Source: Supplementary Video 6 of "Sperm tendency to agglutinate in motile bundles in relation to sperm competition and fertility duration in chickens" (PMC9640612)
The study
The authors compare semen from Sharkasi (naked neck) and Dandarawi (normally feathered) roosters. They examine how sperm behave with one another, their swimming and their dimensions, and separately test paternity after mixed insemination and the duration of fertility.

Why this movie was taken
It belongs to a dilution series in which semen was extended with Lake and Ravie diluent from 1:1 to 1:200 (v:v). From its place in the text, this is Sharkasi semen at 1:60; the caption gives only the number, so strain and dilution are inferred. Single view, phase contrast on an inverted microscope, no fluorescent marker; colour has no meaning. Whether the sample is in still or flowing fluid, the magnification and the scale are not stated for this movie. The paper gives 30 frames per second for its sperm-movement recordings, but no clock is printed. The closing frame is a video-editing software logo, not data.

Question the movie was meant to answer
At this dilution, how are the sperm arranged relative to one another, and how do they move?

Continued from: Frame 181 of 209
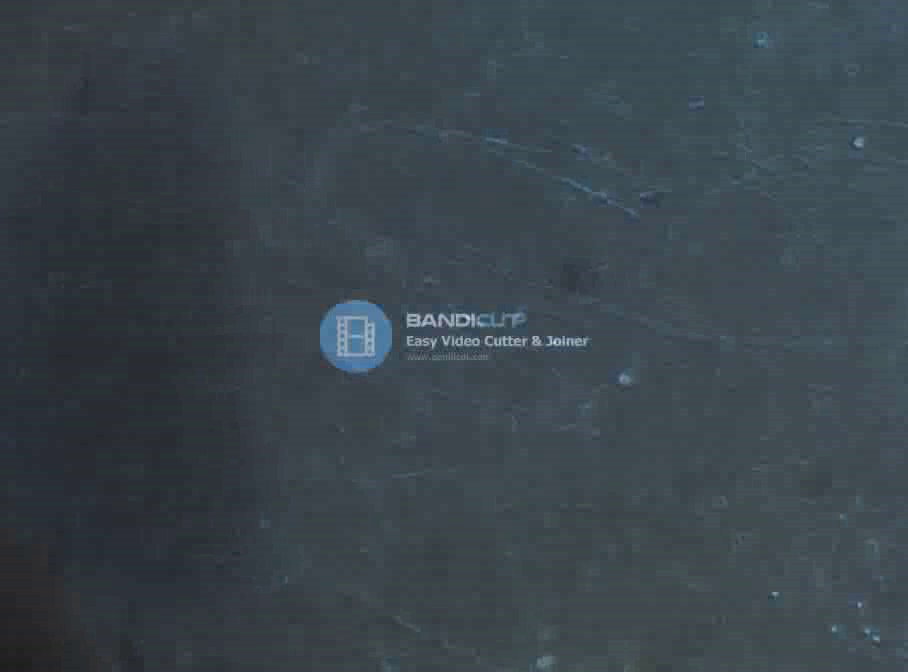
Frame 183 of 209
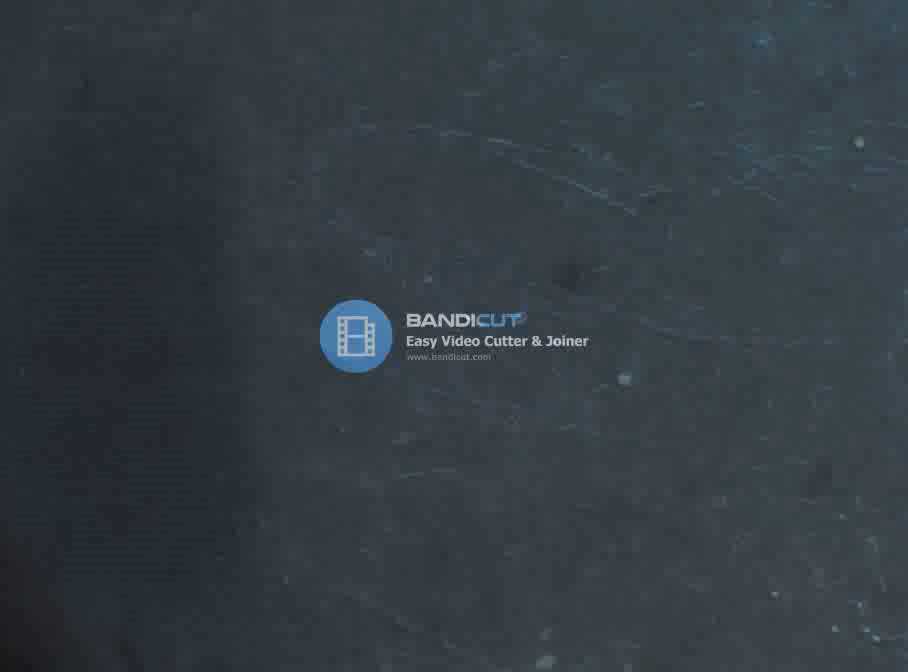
The sperm still show no movement or rearrangement that can be trusted. The fork's tips and the larger free rounded bodies keep their positions. Almost nothing differs until one step late in the interval, when the forked stem thins along its existing course and the short level strand below the arc appears gently bowed. A live bundle could bend like that, but the logo's small lettering sharpens at the same step, so a refresh of the compressed image probably explains both changes.

Some radiating strands of the tangle beyond the fork become readable again at that step, with no cells seen swimming in to rebuild it. This supports the earlier view that the knot's disappearance was image loss and not sperm releasing one another. The stem's thinning likewise does not show cells leaving the bundle, and nothing here bears on flagellar beating or on what holds bundles together.

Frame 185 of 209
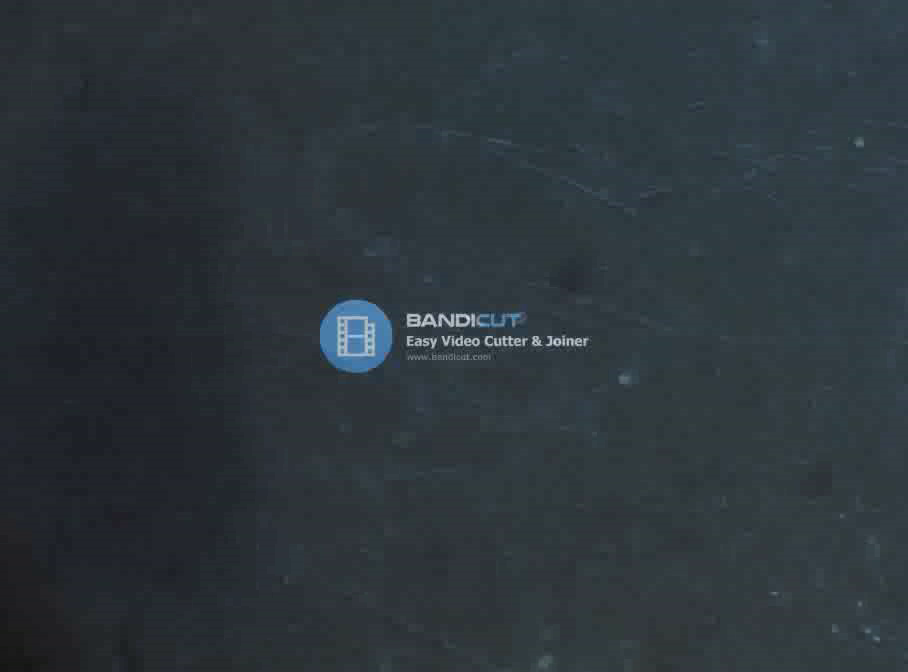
The sperm still show no movement or rearrangement that can be trusted. The free rounded bodies and the end of the forked stem's lower branch hold their positions, and nearly all the change comes in one step at the end of the interval, in widely separated structures at once.

The short level strand below the arc, which looked gently bowed in the last note, now reads as a faint, nearly straight line. No intermediate bending is seen, which supports the view that the bow came from image compression and not from flagellar thrust. At the same step, the cord past the dark blur loses most of its far portion without any recoil, while a thread leading from the stem's tip toward the tangle reads as more continuous. Sperm are therefore probably neither leaving the cord nor linking the stem to the tangle, and nothing here bears on how bundles form or hold together.

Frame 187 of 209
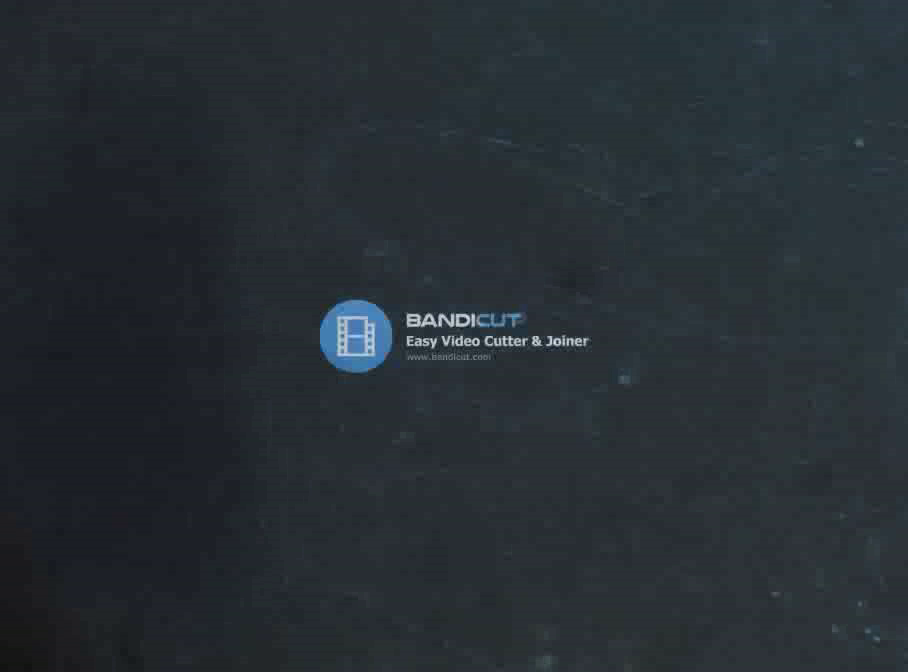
The sperm still show no movement or rearrangement that can be trusted. The larger free rounded bodies and the cluster of bright points below them stay in place, and the forked stem's lower branch dims along its old course without bending or recoiling.

The thread from the stem's tip toward the tangle, which read as more continuous in the last note, is now reduced to faint, separate pieces. No cells are seen swimming out of it, which supports the view that the apparent link was not sperm joining the two assemblies. The cord past the dark blur has nearly vanished, and the short level strand below the arc keeps only a small visible piece. These sperm are probably just losing contrast in a held, fading image, so the frames say nothing new about flagellar beating or about what holds bundles together.

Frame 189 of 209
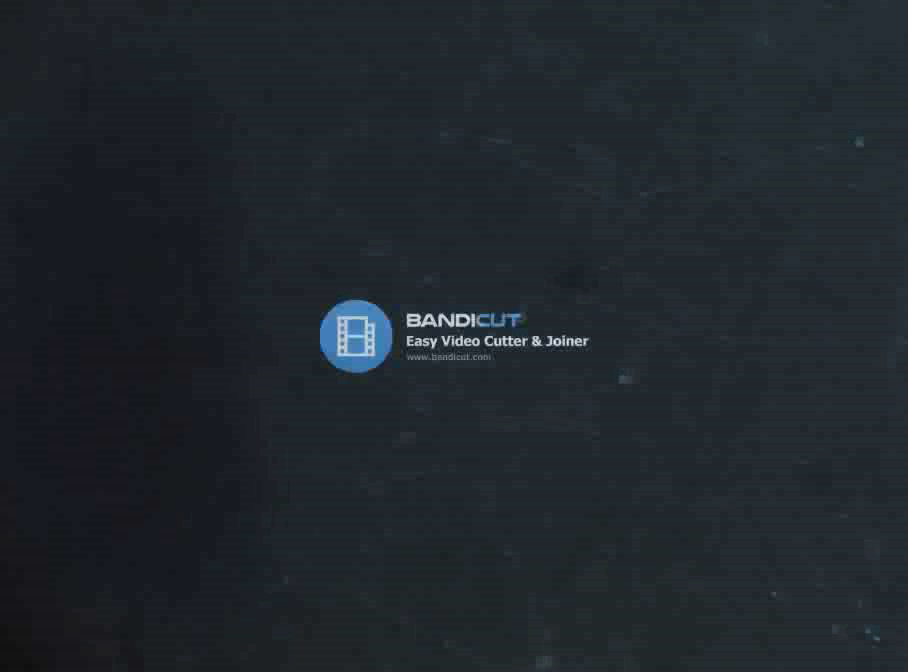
The sperm still show no movement that can be trusted, and the main bundle now drops below visibility. The thread leading from the fork toward the tangle goes first. The forked stem then breaks into a few faint pieces, which lie along its old course with no bending, recoil or drift, and its lower branch loses its tip. The short level strand below the arc is no longer distinct.

The larger free rounded bodies stay visible in the same places, while some of the small bright points below them dim or vanish. Compact, bright bodies therefore outlast even thick bundles, probably because they have more contrast to lose in a held, fading image. The view now looks like scattered bodies without bundles, but that does not mean the sperm have dispersed, and it adds nothing about flagellar beating or what holds bundles together.

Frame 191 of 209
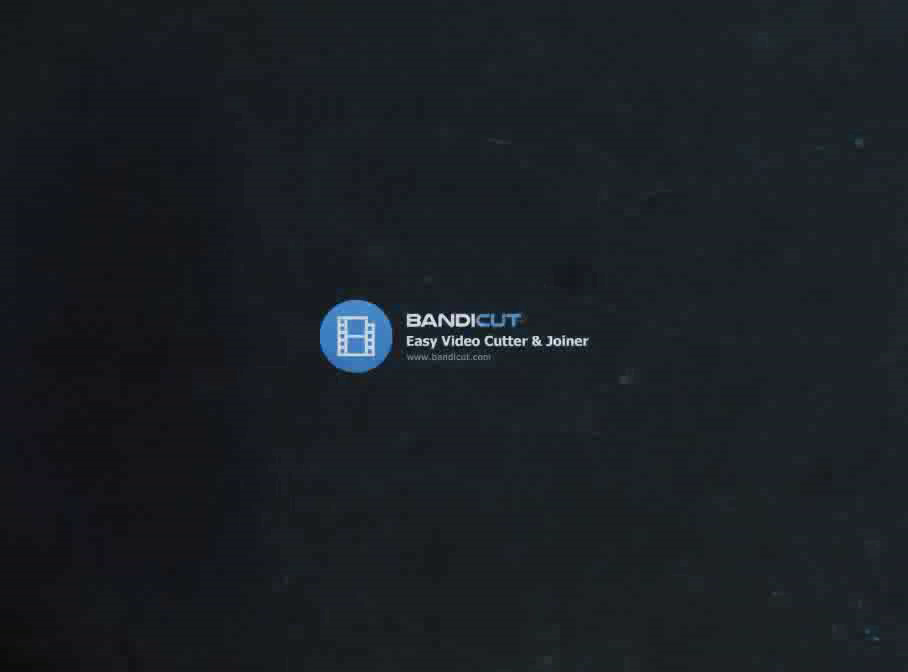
The sperm still show no movement that can be trusted; the held image has simply faded further. Of the forked stem, one short piece and a trace of the branch near its tip remain on their old courses, with no bending, recoil or drift, so the lost stretches do not show cells peeling away.

The free rounded bodies also stay in place, but they dim unevenly: one nearly disappears while that short piece of stem is still readable. This qualifies the last note's claim that compact, bright bodies outlast thick bundles, because survival here probably depends on local contrast and compression as well as on the kind of structure. What remains visible therefore cannot be used to compare bundled sperm, single sperm and other bodies, and it adds nothing about flagellar beating or what holds the bundles together.

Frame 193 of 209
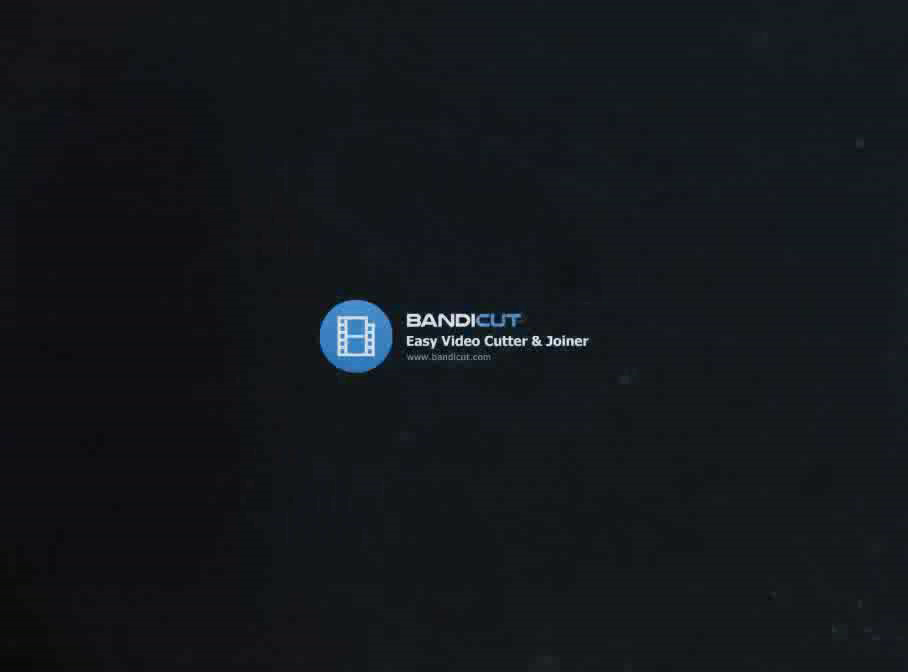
No sperm can be made out any longer, bundled or single, so this interval shows nothing of their behaviour. The last short piece of the forked stem weakens and then vanishes along its old course, as does the trace near the branch tip, without bending, recoil or drift. These sperm are therefore probably lost to the fading held image and have not peeled away or swum off.

A few rounded bodies and some of the bright points below them remain as faint marks in their old places, although they too dim. Their outlasting the stem does not make them more stable than the bundles, since the previous note already saw one such body nearly vanish before it. The live frames remain the only evidence for motile sperm forming reversible bundles, and what holds those bundles together is still open.

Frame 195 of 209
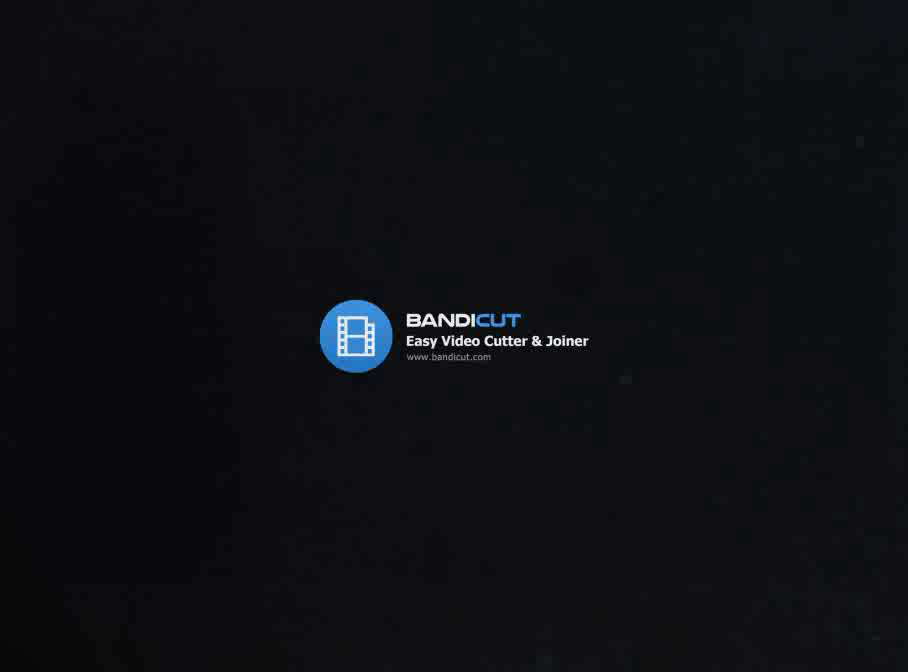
The sperm remain invisible, so nothing about their swimming or bundling can be read from this interval. Two of the larger free rounded bodies persist as faint smudges in their old places, while the cluster of bright points below them weakens first and is then practically lost. None drifts as these bodies did in the live frames, so this is still a held image fading out and not cells or debris moving away.

A few small dark patches appear in the final step where no cell or strand had been followed. They are blocky and arise without anything moving in, so they are probably compression in a nearly black image and not new cells. The biological conclusion is unchanged: the live frames show motile sperm in reversible bundles, without revealing what holds them together.

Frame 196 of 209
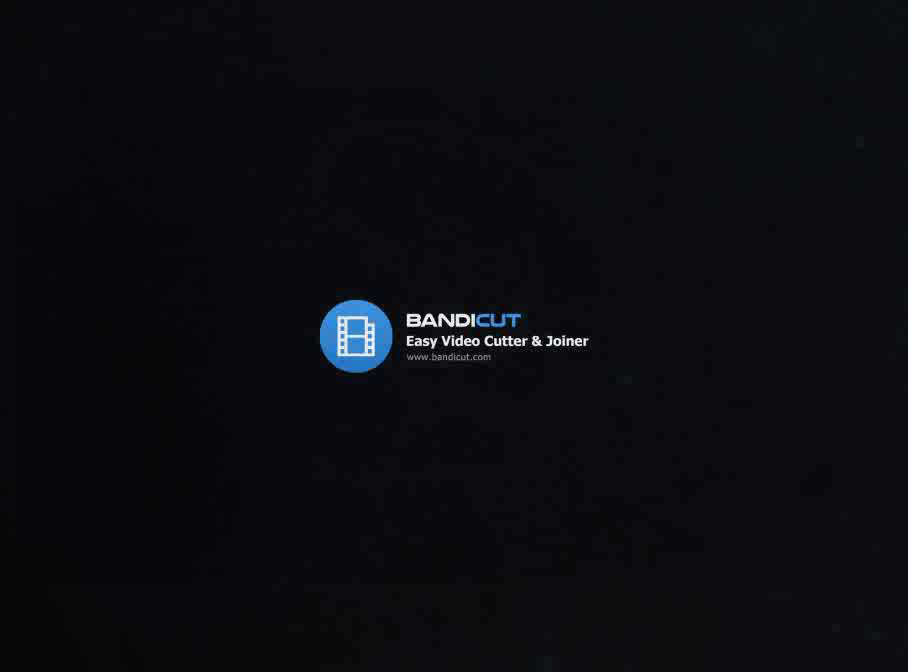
The sperm remain invisible, so this single-frame step carries no information about their swimming or bundling. The last two free rounded bodies dim further in their old places without drifting, as expected if a held final image is still fading.

The blocky dark patches that appeared in the previous frame are already gone or no longer distinct, and nothing is seen moving away from them. Cells would be unlikely to arrive and leave within one frame while everything else stays fixed, so this supports the earlier reading that the patches came from compression. The case for motile sperm forming reversible bundles at this presumed dilution still rests entirely on the live frames.

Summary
Rooster sperm swim by bending their flagella. Here they behave as a loose active network, in which single cells coexist with cable-like strands, probably many sperm lying side by side and end to end. Times assume 30 frames per second.

Bundles and a wide arc were present from frame 1. By frames 26-51 (about 1-2 s), strands merged, pivoted, straightened and frayed, and one lower strand moved opposite to the drifting free bodies. By frame 76 (2.5 s), a rounded body lodged in the upper strand had been carried to its leading end; soon after, it slid off and travelled on alone. By frame 101 neighbouring bundles had joined into a forked stem. By frame 126 (4 s), the cord below the dark blur had kinked into a V and broken, and by frame 151 (5 s) separate strands had linked into a longer cord and a bright point had joined the upper branch. Before live movement ended at frame 158, a kinked branch straightened again. Probably, shared thrust aligns and stretches bundles while unequal thrust buckles them, though flow and adhesion could contribute. Later frames show a held image that then fades, so the disappearance of threads is not dispersal.

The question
The movie answers this partly. At this presumed 1:60 dilution, sperm are arranged both singly and in bundles that branch, meet at knots and partly share an axis (frames 1 and 126). Bundles are mobile and reversible: they join (101, 151), break (126) and straighten (158). The best evidence for self-propulsion is the lower strand that moved against the drift of the free bodies (26-51); in a microfluidic study of the same strain, bundles tended to swim against flow (PMC9338266). Forward movement of the cord below the dark blur was no faster than drift, and free bodies moved at unequal speeds, so local currents matter too. The movie cannot give flagellar beat, single-cell speed, the fraction bundled or the cause of bundling. Strain and dilution are inferred, and a dilution effect needs the rest of the series.

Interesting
1. Some knots, including the one below the arc and another where lower strands meet, stay near the same place through the live movie (frames 1 and 126) while their strands change. They could be sperm stuck to the glass or to mucus-like material, acting as anchors; Sharkasi bundles have been reported to stick to channel walls and debris through an adhesive substance (PMC9338266). Moderate confidence in the persistence, low in the cause. Test with non-stick chambers, focal stacks and membrane or mucin labels.

2. The cord that kinked and broke (frame 126) and the branch that straightened (158) suggest bundles buckle under internal thrust and recover under tension. Moderate confidence. Test by imaging fluorescent heads and flagella at high speed, and by comparing motile with immobilised sperm in controlled flow.

3. A rounded body stayed at one place on the upper strand for about 50 frames, was then driven along it at about three times the free bodies' speed, and left its front end (about frames 56-82). Bundles may carry attached particles along their length as their cells beat, like a conveyor. High confidence in the path, low in the cause, because faster local flow could do the same. Test by adding passive beads and tracking those on bundles against those beside them, with motile and immobilised sperm.

